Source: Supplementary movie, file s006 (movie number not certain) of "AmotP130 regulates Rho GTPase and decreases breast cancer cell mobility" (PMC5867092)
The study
The authors change the level of AmotP130, an isoform of angiomotin reported to bind F-actin, in human breast cancer cell lines. They knock it down in MCF7 cells, which express it highly, and overexpress it in MDA-MB-231 cells, which express little, then examine cell shape, actin, adhesion and movement.

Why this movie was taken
It is one of four live-cell recordings, apparently one each for MCF7, MCF7 knockdown, MDA-MB-231 and MDA-MB-231 overexpressing cells. The file carries no label; from file order it is probably one of the two MDA-MB-231 conditions, but which one is unsure. Cells were seeded on culture dishes and fields of low cell density were chosen. The image is greyscale transmitted light with no fluorescent marker, in a single panel. One image was taken every 15 min; the printed clock runs from 0 to about 10 h. Scale bar 50 µm.

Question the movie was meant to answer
Do these cells form pseudopodia, when and where on the cell, and how do the cells change shape and position over time?

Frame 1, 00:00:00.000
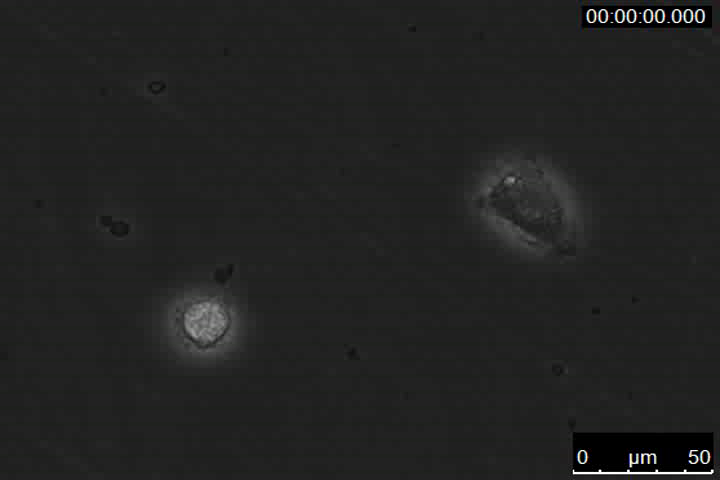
Two isolated breast cancer cells, probably MDA-MB-231, sit on a dish with no neighbours in contact, so each one's shape depends on its own cytoskeleton and its grip on the substrate. Such cells generally move by polymerising actin against the membrane to push out a pseudopodium, anchoring it through integrin adhesions, then contracting with myosin II to draw in the rear. AmotP130 is reported to bind F-actin, so changing its level could alter where protrusions form, how long they last, or how firmly they attach; this unlabelled movie can show only the resulting shapes and movements.

The two cells start in different states. One is adherent but only partly spread: it is roughly 40 µm long, and its body still looks slightly brighter than the dish inside a strong halo, so it is probably fairly thick. It tapers toward one end and has a bright granule or vesicle near the other. That asymmetry suggests polarity, but a single frame cannot tell front from rear. The other is a compact sphere about 17 µm across, its thickness making it far brighter, with no clear pseudopodium. It may be loosely attached and yet to spread, rounded for mitosis, or unhealthy; its smooth, unfragmented outline gives no clear sign of apoptosis. Whether it flattens, divides or stays round should separate these possibilities.

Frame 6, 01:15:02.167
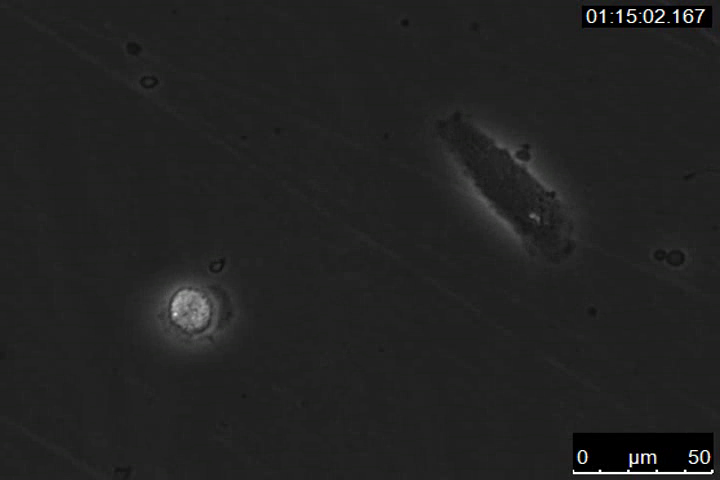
The spread cell flattens and elongates, almost entirely by pushing out one end. A broad, thin lamella forms at the end away from its tapered tip and advances about 20 µm by 0:45, while the opposite end first draws in by about 10 µm at 0:30 and then re-extends only to where it began. The cell goes from roughly 40 to just over 60 µm in the first 45 min and then largely holds about 65 µm. Its interior loses brightness between 0:30 and 0:45, so it probably thins as it spreads. Actin polymerisation probably drives the protrusion, and the plateau suggests adhesions at the two ends balancing contractile tension. A bright granule now lies near the originally tapered end, so such granules do not mark a fixed front. The cell stretches more than it travels, so the polarity suggested earlier has not yet produced a clear front and rear.

The other cell keeps a rounded body but is active: short, thin protrusions appear on different sides, and a dark crescent now spreads beside it. These are probably lamellae that fail to anchor, though blebs remain possible at 15-min sampling. This activity favours a live, poorly spread cell over a mitotic or inert one, without excluding stress. Its displacement is only a few µm, part of it field drift.

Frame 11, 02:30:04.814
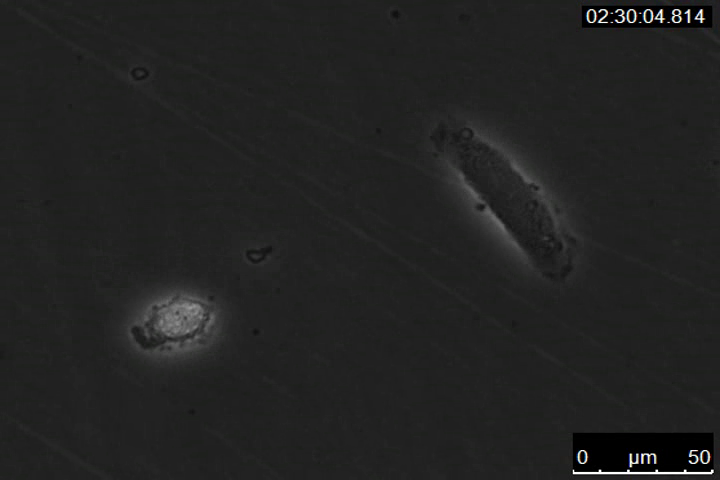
The spread cell goes through a contraction and re-extension cycle. The end that made the first lamella narrows and draws in, shortening the cell from nearly 70 to about 50 µm by 2:00, when the body is broad with several ragged edge protrusions. Within the next 15 min it stretches back to about 70 µm along nearly its old axis. The opposite end stays out and creeps forward by only several µm, so its adhesions probably hold while the other end detaches under myosin tension and actin then pushes it out again. The earlier plateau was therefore only a temporary balance, and there is still little net migration.

The rounded cell fringes its whole margin with short protrusions, then at 2:00 concentrates them into one flat lamella about 10 µm wide. That lamella is gone 15 min later, small lobes appear on other sides, and a dark protrusion then returns on the first side as the body becomes oval. Its flat form favours lamellae over blebs. Repeated protrusion without division over 2.5 h further weakens mitosis; adhesion or polarity probably fails to stabilise.

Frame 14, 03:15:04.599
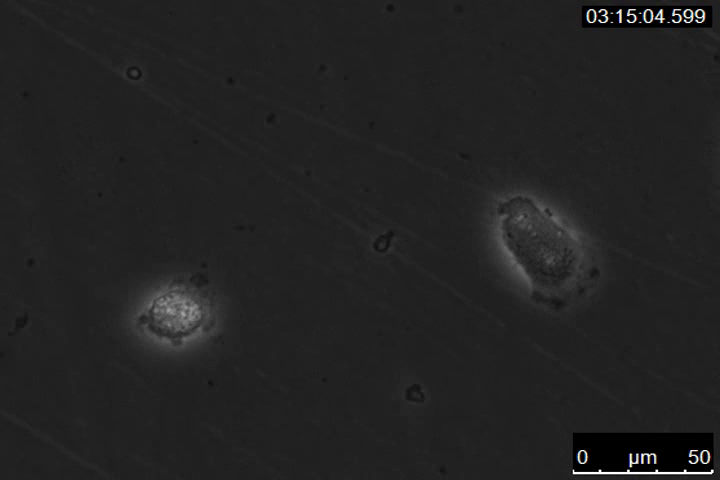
The spread cell now begins to migrate with a provisional front and rear. The end that contracted and re-extended earlier draws in by roughly 10–15 µm per frame, about 35 µm in all, while the opposite end keeps its hold and advances up to 10 µm, so the body moves by about 20 µm. Rear adhesions probably release progressively as myosin II pulls, since withdrawal is steady rather than one snap. The cell shortens from about 70 to 45 µm, becoming wider and probably thicker. By 3:00 the advancing end bears a thin lamella with a dark, ragged margin, probably actin-rich ruffles; it persists and broadens at 3:15. This resembles the earlier contraction, but the retracted end has not re-extended so far, so whether the polarity lasts is still open.

The rounded cell loses its lamella by 2:45, then forms new ones on two different sides at 3:00, leaving small patches and lobes around the margin at 3:15. Its body barely moves, consistent with competing protrusions that fail to establish one front.

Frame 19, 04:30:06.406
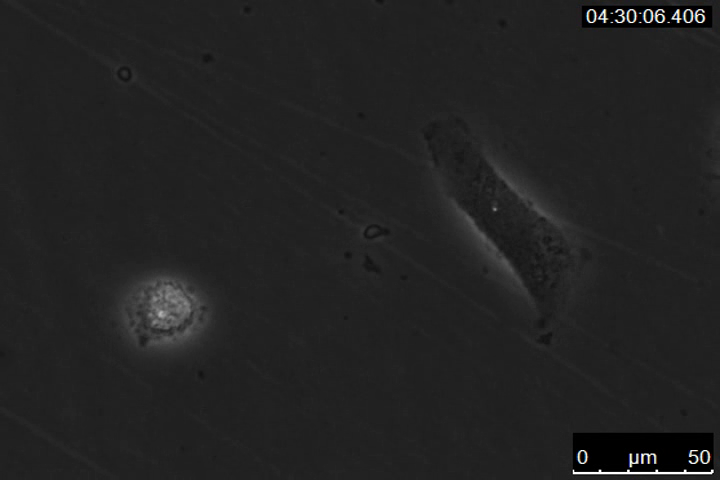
The spread cell keeps its provisional polarity only until about 3:45, then abandons it: the end that had served as rear becomes the more active protrusive end. At first the old front still gains several µm while its lamella narrows to a small ruffled tip, and the old rear just narrows at 3:30 and gains a ruffled tip at 3:45. That rear then opens into a broad lamella by 4:00 and advances about 30 µm by 4:30. Actin polymerisation probably restarted there once contraction eased. The old front stalls and ends pointed, yet stays nearly in place, so its adhesions probably hold. The cell therefore stretches from about 45 to 80 µm, its longest so far, and thins. The earlier front and rear did not last; repeated cycling along one axis fits better than persistent migration.

The rounded cell protrudes from two opposite sides at 3:30, then at 3:45 throws out its largest lamella yet, about 20 µm long, while its thick body shrinks to a bright knob on the far side. Cytoplasm probably flowed into the flat part. By 4:00 most of it has withdrawn, and short protrusions then ring a rounder, wider body, so adhesion probably failed again.

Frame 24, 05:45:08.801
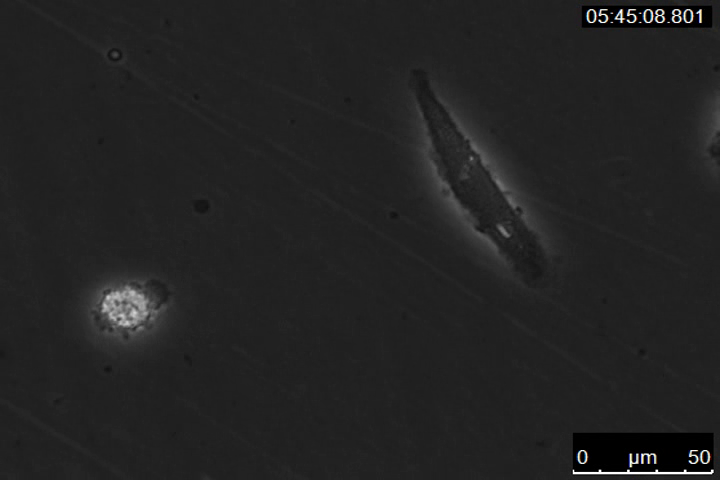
The spread cell keeps pushing from the end that took over protrusion earlier, so the new polarity lasts longer than simple cycling predicted. That end advances through 5:30, while the opposite, pointed end draws in by 4:45 and then sends out only a small ragged lamella. Allowing for drift, the cell shifts about 10 µm, lengthens to roughly 90 µm and narrows into a spindle. Tension between end adhesions probably pulls the flanks inward, leaving small nubs that may be retraction fibres or ruffles. At 5:45 the leading lamella shrinks to a narrow tip, so this front may be stalling.

The rounded cell partly spreads: its body dims and becomes oval, then angular, by 5:30, with lamellae on several sides. It then contracts within 15 min to a bright 17 µm body, displaced about 10 µm toward its pointed corner, with one lamella trailing. Unbalanced adhesion and myosin tension probably caused this jump, its clearest displacement yet. A third cell shows a dark-lobed margin at the edge of the field by 5:45. Field drift has helped bring it into view, and it stays some 40–50 µm from the spread cell, so no contact explains either cell's behaviour.

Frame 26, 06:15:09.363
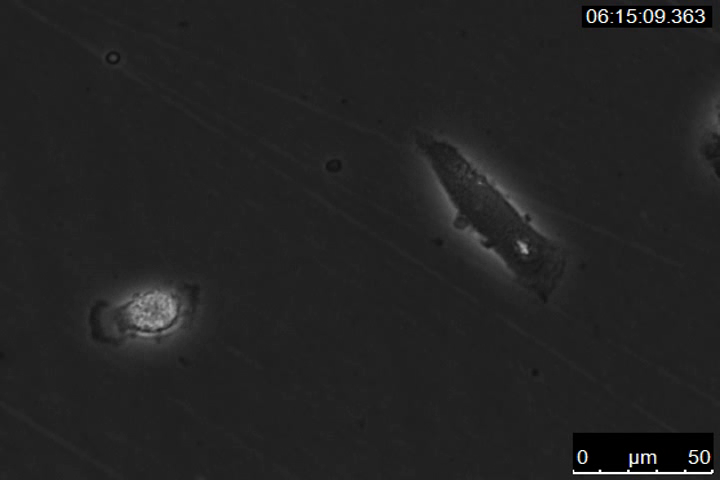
The spread cell reverses polarity again: the former leading end, already narrowed to a tip at 5:45, draws in by more than 20 µm, faster in the first 15 min. The opposite end opens into a broad, ragged-edged lamella and advances several µm. The cell shortens from about 90 to 75 µm and widens, and its bright granule moves about 10 µm toward the new front. Adhesions at the old front probably yielded under myosin tension while actin polymerisation restarted at the other end. A rounded lobe on one flank may be a bleb or a ruffle.

The rounded cell now extends lamellae on opposite sides, both still present after 15 min, giving a span of nearly 40 µm. Its body shifts about 12 µm back toward the previously trailing lamella, whose side advances, while its other outer edge stays nearly in place. That edge has therefore probably anchored, and the body's movement exposes the dark-rimmed lamella behind it. Opposed pulling also makes the body oval.

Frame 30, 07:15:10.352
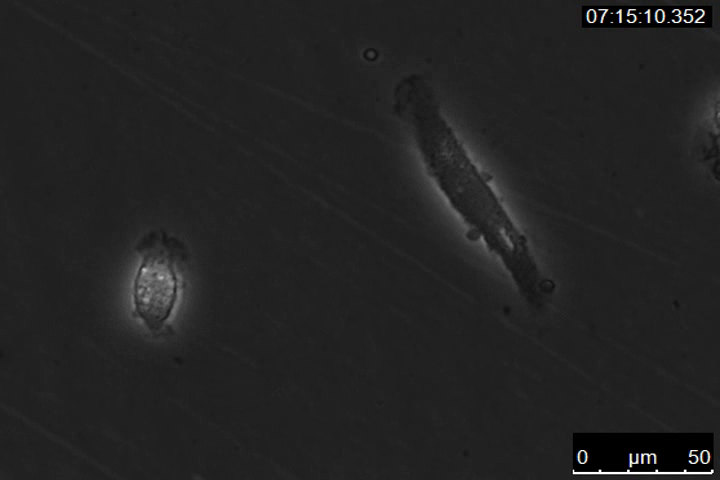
The spread cell reverses again, so the front seen at 6:15 lasted under an hour. Its broad lamella narrows to a point by 7:00, yet that end stays roughly in place and probably keeps its adhesions. The end that had just withdrawn resumes protrusion from 6:45, advances about 20 µm and opens into a ruffled lamella by 7:15. The cell stretches to about 95 µm, its longest yet, while thinning: another swing along one axis. The flank lobe is present throughout, which argues against a single bleb or ruffle; attached debris is possible.

The rounded cell loses the edge I called anchored by 6:30, so that attachment was brief, and contracts to a bright 15 µm body. At 6:45 it protrudes on three sides. One lamella persists, and by 7:00 the body flattens into a triangle behind it, then becomes spindle-like with a tapered rear, moving about 11 µm in 30 min, well beyond drift. One protrusion has probably anchored and outcompeted the others, giving its clearest front and rear so far.

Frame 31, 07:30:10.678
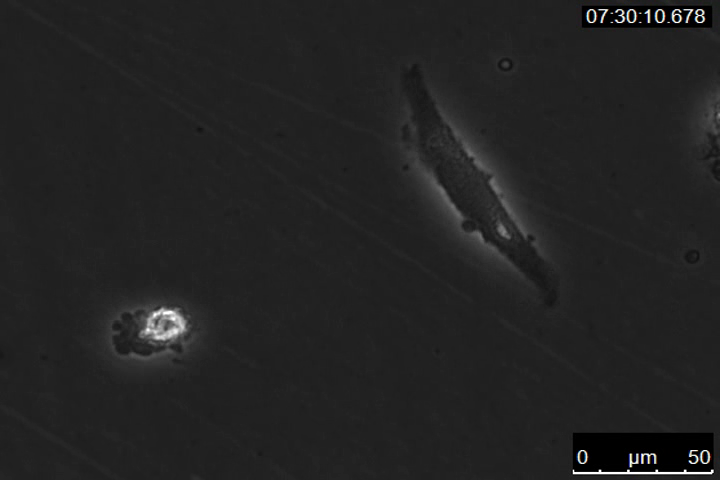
The rounded cell loses its clearest front within 15 min. The front lamella disappears and that edge withdraws by about 25 µm, while the body snaps back some 12 µm to where its tapered rear had been and contracts into a bright mass about 14 µm across. The supposed rear probably held better than the front, which gave way under myosin tension, so I overestimated the front's anchorage. A new flat protrusion already spreads from one flank, roughly perpendicular to the old axis. Its margin is split into rounded lobes about 3 µm wide, so blebbing may contribute alongside actin-driven spreading; 15-min sampling cannot separate them.

The spread cell nearly holds its length, now just under 100 µm. Its ruffled front narrows to a tip that advances only a few µm, leaving a small ragged patch on the flank behind it, and the mid-body widens slightly. Protrusion is probably stalling; similar narrowing at 5:45 preceded withdrawal, but none is visible yet.

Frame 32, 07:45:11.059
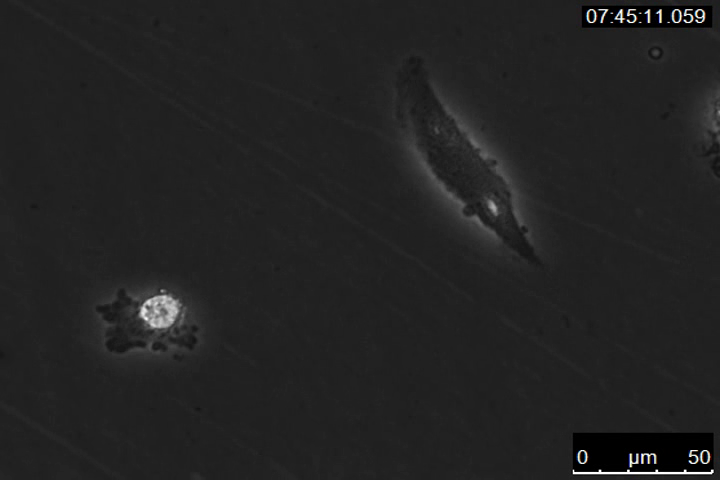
The rounded cell enlarges the flat protrusion it had just started, so its flat margin now spans roughly 36 µm instead of 27 µm. Rather than one sheet, the margin divides into two lobed arms on one side and a separate cluster beneath the opposite flank. Actin-driven spreading probably combines with repeated blebbing, since single blebs in other cells usually retract within minutes. The thick body shifts about 5 µm away from the lower margin and becomes a smoother, granular sphere about 14 µm across, so the spreading edge has not flattened it. Stress or early apoptosis remains possible, but continued extension argues for a live cell.

The spread cell renews its front instead of withdrawing it, so the stall I suggested was brief. The end away from the granule advances about 3 µm and opens a lamella along its flank. The granule end draws in about 15 µm, and the granule moves 9 µm forward; rear adhesions probably yielded to myosin tension. The cell shortens to about 87 µm. Its flank lobe moves with it, consistent with something attached to the cell.

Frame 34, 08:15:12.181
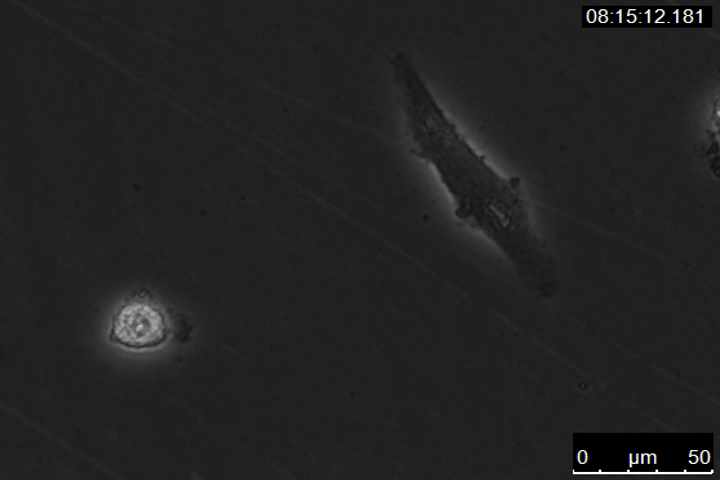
The spread cell reverses polarity once more, so the renewal I described at 7:45 was short-lived. The granule end, which had just withdrawn, first turns from a sharp tip into a faint, thin edge by 8:00, then advances roughly 12–15 µm and broadens into a lamella by 8:15. The opposite end narrows to a point but stays nearly in place, so its adhesions probably hold. Actin-driven extension against that anchor probably stretches the cell from about 87 to just over 100 µm, its longest yet, while the granule shifts only 3–4 µm.

The rounded cell loses its lobed margin by 8:00. Its body moves about 8 µm onto the area the lower lobes occupied, widens to roughly 20 µm and dims, suggesting partial flattening. A smooth, crescent-shaped lamella spreads from one flank, then withdraws by 8:15 as a smaller one appears opposite. This reversible remodelling weakens the apoptosis explanation; competing, poorly anchored protrusions still fit best.

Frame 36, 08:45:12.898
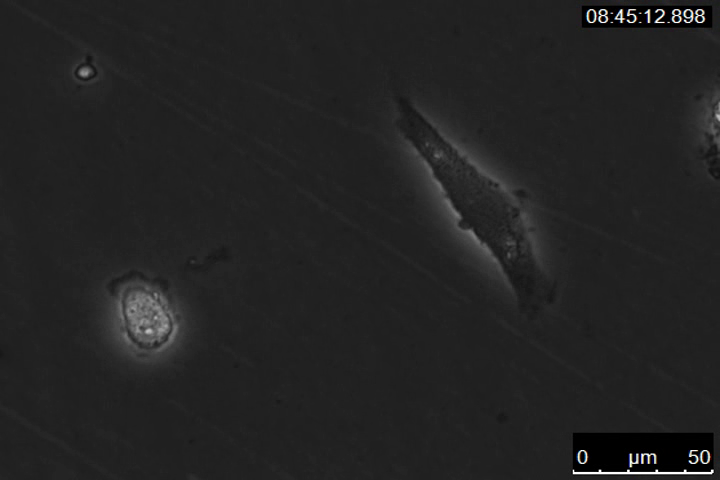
The spread cell lets the rear follow its newest front this time, instead of only stretching. The end away from the granule, which I suggested was firmly anchored at 8:15, withdraws its outermost edge about 8 µm per frame; its thick part draws in first, leaving a faint, patchy edge at 8:30 that is gone by 8:45. Adhesions there probably yield to myosin tension. The granule end opens into a broader, two-cornered lamella by 8:30, then keeps a ragged, forked edge, but it widens rather than advances, gaining only about 2 µm. The cell shortens from just over 100 to about 90 µm and the granule moves roughly 13 µm toward that end, so most of the movement is the rear and cell contents catching up. Earlier moves like this reversed within an hour.

The rounded cell loses its flank lamella by 8:30 and flattens into a dimmer, tapered oval behind a two-lobed protrusion. By 8:45 the lobes form a nearly continuous dark margin about 22 µm wide, while the opposite tip rounds up. That protrusion persists but pulls back about 3 µm, and the body retreats similarly, so it is probably only weakly anchored. The dark fragment nearby is unconnected, so I do not count it as a pseudopodium.

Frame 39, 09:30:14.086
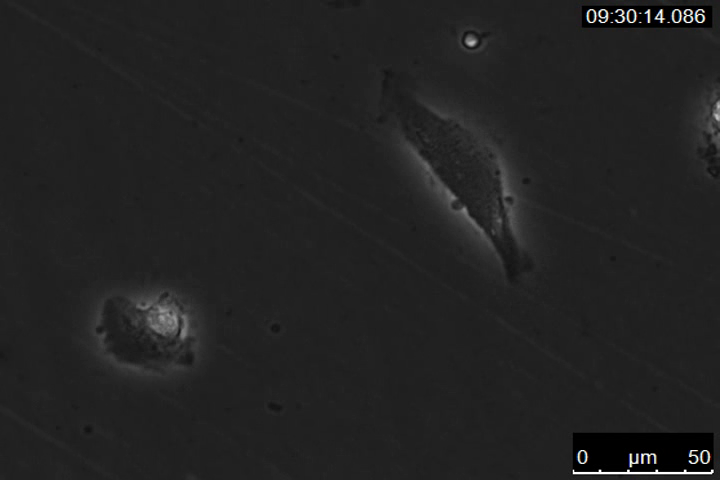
The rounded cell achieves its most extensive spreading yet, after again switching the side from which it protrudes. By 9:00 its weakly held lamella is gone, the body has contracted to a bright 16 µm sphere, and a lobed protrusion about 19 µm wide has emerged from the opposite side. That protrusion expands by 9:15 into a scalloped sheet, leaving a bright knob only 10 µm wide. At 9:30 the sheet is larger and smoother-edged, the cell spans about 35 µm, and the knob has dimmed. Cytoplasm has probably flowed into the sheet, and growth across successive frames suggests stronger adhesion than in the collapse after 3:45. The body lies off-centre, but lasting polarity is unproven.

The spread cell reverses front again. Its end away from the granule narrows to a tip at 9:00, becomes a lamella by 9:15, then advances about 10 µm with a forked edge. At 9:15 one flank also swells outward by roughly 10 µm and has partly receded by 9:30, so its activity is not confined to the ends; this may be a broad protrusion or cytoplasm pushed sideways. The granule end draws in by about 13 µm into a narrow foot after 9:15. Length stays near 90 µm, so actin-driven advance and myosin-driven rear retraction are probably nearly balanced, moving the cell rather than stretching it.

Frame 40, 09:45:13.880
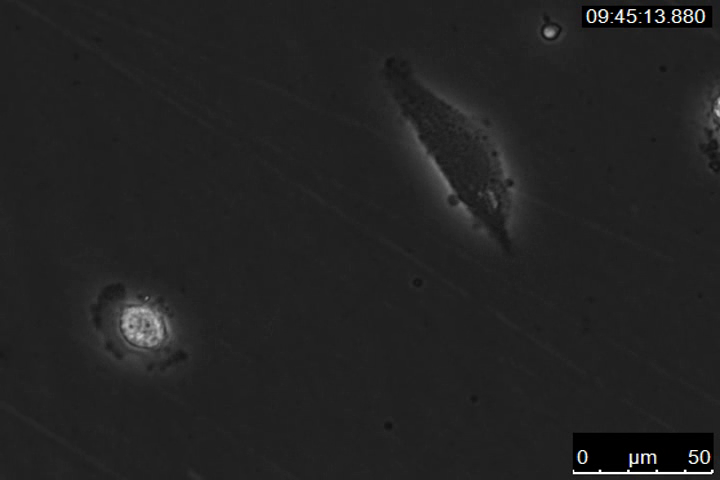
The rounded cell again fails to hold its spread form. Within 15 min the sheet loses its continuity and the body contracts to a bright, granular mass about 16 µm across, roughly 8 µm toward where the sheet had been. Myosin II probably drew the cytoplasm back into the body. Separate dark patches still mark much of the former margin, across about 35 µm, so some peripheral adhesions probably survived. Thin membrane may connect them, but the bright body's halo could hide it. The stronger adhesion I suggested at 9:30 was therefore at best partial and did not stabilise spreading. Similar recoveries after earlier rounding make mitosis or death an unnecessary explanation.

The spread cell keeps its latest polarity for now. Its rear, the granule end, draws in about 8–10 µm and loses its foot to a point, while the granule moves about 5 µm forward. The front gains only a few µm and its fork becomes a blunt tip. Rear withdrawal outpaces protrusion, shortening the cell to about 83 µm.

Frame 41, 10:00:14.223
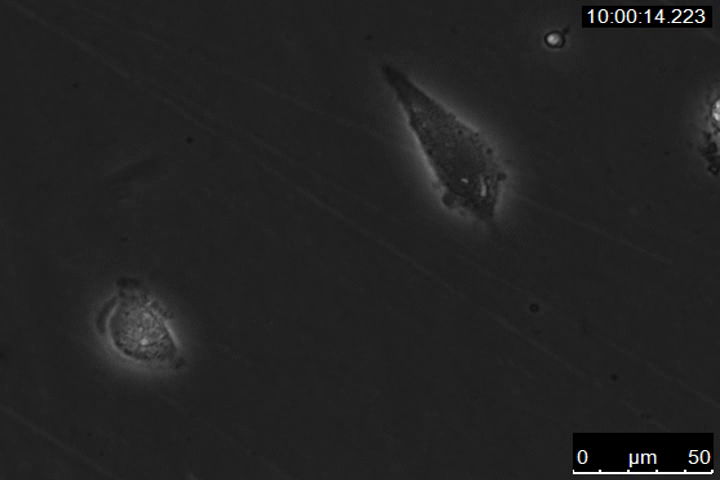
The rounded cell spreads again within 15 min, this time by flattening its body between the marginal patches that survived the last contraction. The body dims and widens from about 16 to 25 µm with its centre almost still, while the overall span stays just under 40 µm. This supports my suggestion that some peripheral adhesions survived: cytoplasm probably flowed back toward them as myosin tension eased. The recovery again argues against death.

The spread cell contracts without advancing. Its rear withdraws about 13 µm, the granule moves roughly 4–5 µm forward, and the front narrows to a point near its former position, so length falls to about 68 µm. The rear becomes wide and ragged; this may be gathered membrane or new protrusion, so another reversal is possible but unproven.

Over 10 h both cells made pseudopodia, the spread cell mainly at its two ends and the rounded cell around its margin, but neither kept a lasting front. Without the label, this cannot be attributed to AmotP130.

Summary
These two isolated breast cancer cells, probably MDA-MB-231, probably move by pushing out actin-driven protrusions, anchoring them through adhesions and contracting with myosin II. Neither kept a lasting front. The spread cell worked along one axis: it flattened and elongated by 1:15, moved with a provisional polarity at 3:15, then reversed by 4:00–4:30, 6:15, 7:15, 8:15 and 9:15–9:30. Its length swung from about 40 to just over 100 µm, and was 68 µm at 10:00 after its rear drew in. The reversals largely but not fully cancelled: with field drift removed, its midpoint moved roughly 22 µm between 4:30 and 10:00, and just under 20 µm over the whole 10 h.

The rounded cell protruded from changing sides. It spread broadly (3:45, 9:30), but repeatedly contracted again (4:00, 5:45, 7:30, 9:45), probably because its protrusions were weakly anchored. It was respreading at 10:00. Its body often jumped about 10 µm between frames, yet shifted only about 15 µm net, nearly all of it after 4:30. It never divided or visibly fragmented.

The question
Both cells form pseudopodia throughout. The spread cell places them mainly at its two ends, as at 4:30 (broad lamella), 7:15 (ruffled front) and 8:45 (front at the opposite end), with one brief flank swelling at 9:15 that may also be a protrusion. The rounded cell places them anywhere around its margin, as at 4:30 (all round), 7:15 (one side), 9:30 (large sheet) and 10:00. The spread cell changes length and creeps; the rounded cell alternates between partial flattening and rounding, with little net travel. A third cell, partly in view at the field edge from about 5:45, also has lobed margins but cannot be followed.

The movie answers the descriptive question clearly for these two cells, but only partly for the cell line. Sampling every 15 min cannot fully separate lamellae from blebs. A companion recording (s007), also unlabelled, shows a cell stretching to about 80 µm from both ends and then collapsing, so this behaviour is not unique to this file. Without labels nothing can be attributed to AmotP130.

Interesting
1. The spread cell keeps its axis while its front switches ends, often within one to two hours. Melanoma cells on ridged substrates can also oscillate between opposite lamellipodia, modelled as competition for shared Rac and Rho [PMC5436877]. Here the two ends' movements are only weakly opposed from frame to frame, so simple competition is not established. The dish scratches lie well off the cell's axis, which argues against guidance along them; microtubules or stress fibres may hold it. The pattern is clear; the mechanism is a guess. Test: image Rac and RhoA sensors with the centrosome, and add low-dose nocodazole or a ROCK inhibitor.

2. The rounded cell refills between marginal patches left by its 9:45 contraction. Surviving adhesions may give it a short memory of where it had spread. I am moderately sure of the pattern, but it was seen once. Test: image paxillin and membrane by TIRF every few seconds, which would also separate blebs from lamellae.

3. Two cells in one field behave differently for 10 h. MDA-MB-231-derived cultures are known to mix spindle cells bearing small lamellipodia at each end with small round cells bearing a large lamellipodium, without substantial blebbing [PMC8833404], so the contrast may be ordinary variation. Cell-cycle stage, integrin level, AmotP130 level or poor health could also explain it. The difference is clear; its cause is unknown. Test: track many cells, then stain the same ones for AmotP130, active integrin and viability.

